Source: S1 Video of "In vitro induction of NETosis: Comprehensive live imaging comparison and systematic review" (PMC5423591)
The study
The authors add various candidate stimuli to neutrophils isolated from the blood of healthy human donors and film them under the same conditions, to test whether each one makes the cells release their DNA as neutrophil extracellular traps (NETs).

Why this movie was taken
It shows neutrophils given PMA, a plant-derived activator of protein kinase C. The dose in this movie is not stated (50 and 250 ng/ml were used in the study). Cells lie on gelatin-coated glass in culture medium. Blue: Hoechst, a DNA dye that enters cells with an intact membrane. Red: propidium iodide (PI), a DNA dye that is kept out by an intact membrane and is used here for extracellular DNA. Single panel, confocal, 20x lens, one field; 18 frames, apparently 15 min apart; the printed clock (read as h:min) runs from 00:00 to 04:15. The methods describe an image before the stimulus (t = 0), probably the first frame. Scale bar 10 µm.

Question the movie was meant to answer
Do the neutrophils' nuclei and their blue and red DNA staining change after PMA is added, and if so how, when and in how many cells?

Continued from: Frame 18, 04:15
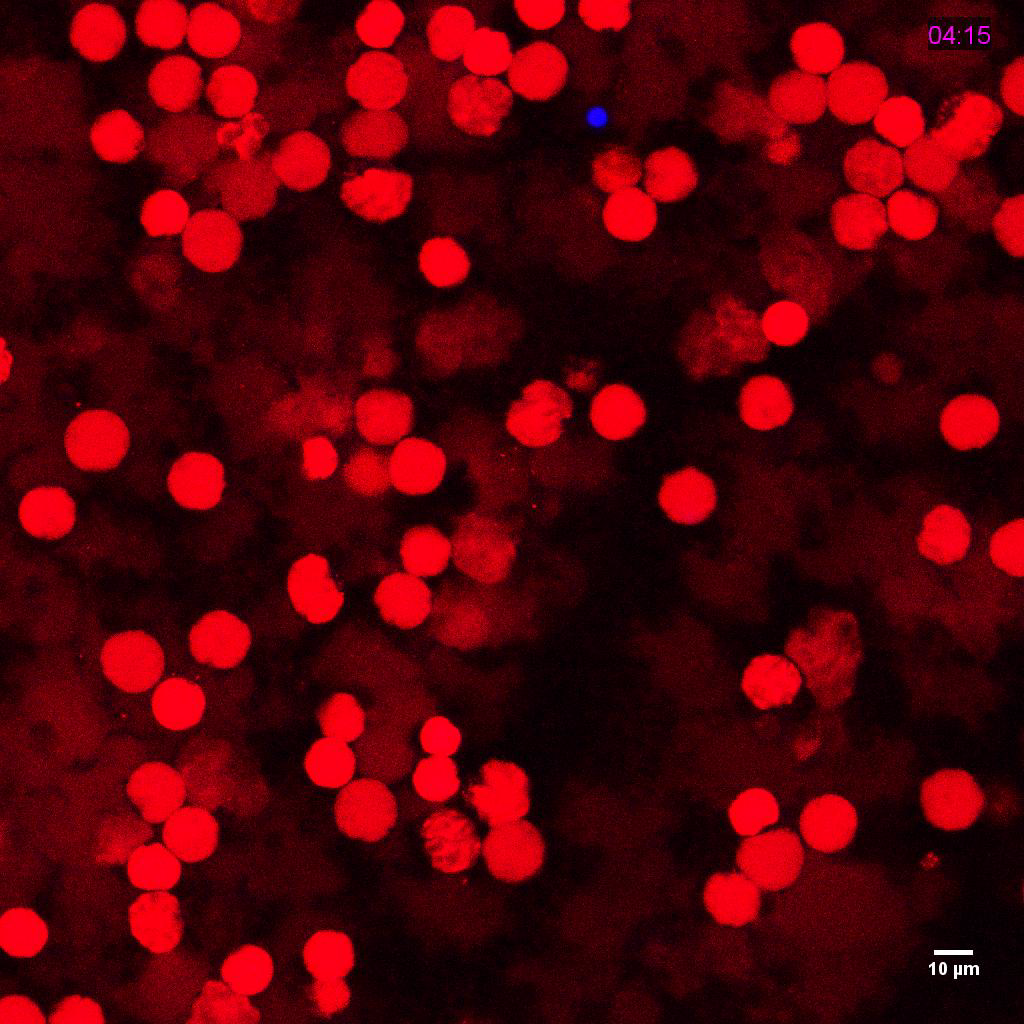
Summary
Neutrophils keep their DNA compact in a lobed nucleus behind two membranes. In other work, PMA activates protein kinase C and NADPH oxidase, after which granule proteases loosen the chromatin (PMC4471680 for the protease step) and its swelling ruptures both membranes (PMC6138659). This movie shows only DNA and membrane leakage, so those steps are inferred.

At 00:00 most nuclei are lobed and exclude PI. By 00:30 their lobes have separated and the cells are regrouping, partly around damaged cells, probably through adhesion, spreading and perhaps attraction. A few leak early, and by 01:30 the lobes draw together and plump up. Mass membrane failure follows a lag, mostly between 01:45 and 03:00.

Two orders appear, with different ends. Some nuclei swell into pale discs 11–13 µm wide before admitting PI; about thirty are present at 02:15 and 02:30, and nearly all then disperse into haze. Others admit PI while compact or lobed, swell afterward into discs about 13–16 µm wide or fray, and mostly stay in place. Between 03:00 and 04:15 few intact cells remain, and chromatin in the dead ones continues to round, swell or fray. One compact nucleus still excludes PI at the end.

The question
Yes: nuclei and staining change in nearly every cell. Lobed or compact, Hoechst-positive, PI-negative nuclei dominate at 00:00 and 01:30. At 02:30 compact nuclei, pale discs, PI-positive discs and clouds coexist. About a dozen nuclei largely exclude PI at 03:00, and one at 04:15. At the end about a hundred PI-positive bodies remain, perhaps half the nuclei present at 01:45, with faint PI-positive haze over some 60% of the field. Hoechst fading partly reflects dilution of swelling chromatin, but its loss in PI-positive nuclei probably reflects PI quenching or displacing Hoechst, not DNA loss.

The movie answers the question about nuclei and staining clearly. It supports NETosis only partly, because PI also stains DNA still inside dead cells and no threads are resolved. Without an untreated control here, causation by PMA is not proven.

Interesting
First, three neighbouring nuclei, lobed and PI-positive at 03:00, are round discs by 04:15. Chromatin can evidently swell after the membrane leaks, perhaps through residual protease activity. I am confident of the order but not the cause. Adding protease or PAD4 inhibitors only after PI entry, with a separate plasma-membrane marker, would test it.

Second, the order of events predicts whether DNA escapes. Swelling behind an intact membrane may build pressure that bursts the cell, whereas an early leak may relieve it and leave a cortex or envelope that confines the chromatin. In the paper's ionomycin movie most nuclei admit PI early while compact, then swell into lasting discs with little haze and no obvious pale stage, which fits. The link is clear; pressure and confinement are guesses. Imaging lamin, actin and membrane, or puncturing pale-disc cells gently, would test it.

Third, most cells fail within about 75 min after a longer lag. They may share an internal timer, or dying cells may trigger neighbours, as shown for dense neutrophils elsewhere (PMC10980821). I am fairly sure of the wave, unsure of its cause. Tracking sparse and dense cultures under flow, with an oxidant reporter, would separate these, with unstimulated cells controlling for imaging damage.

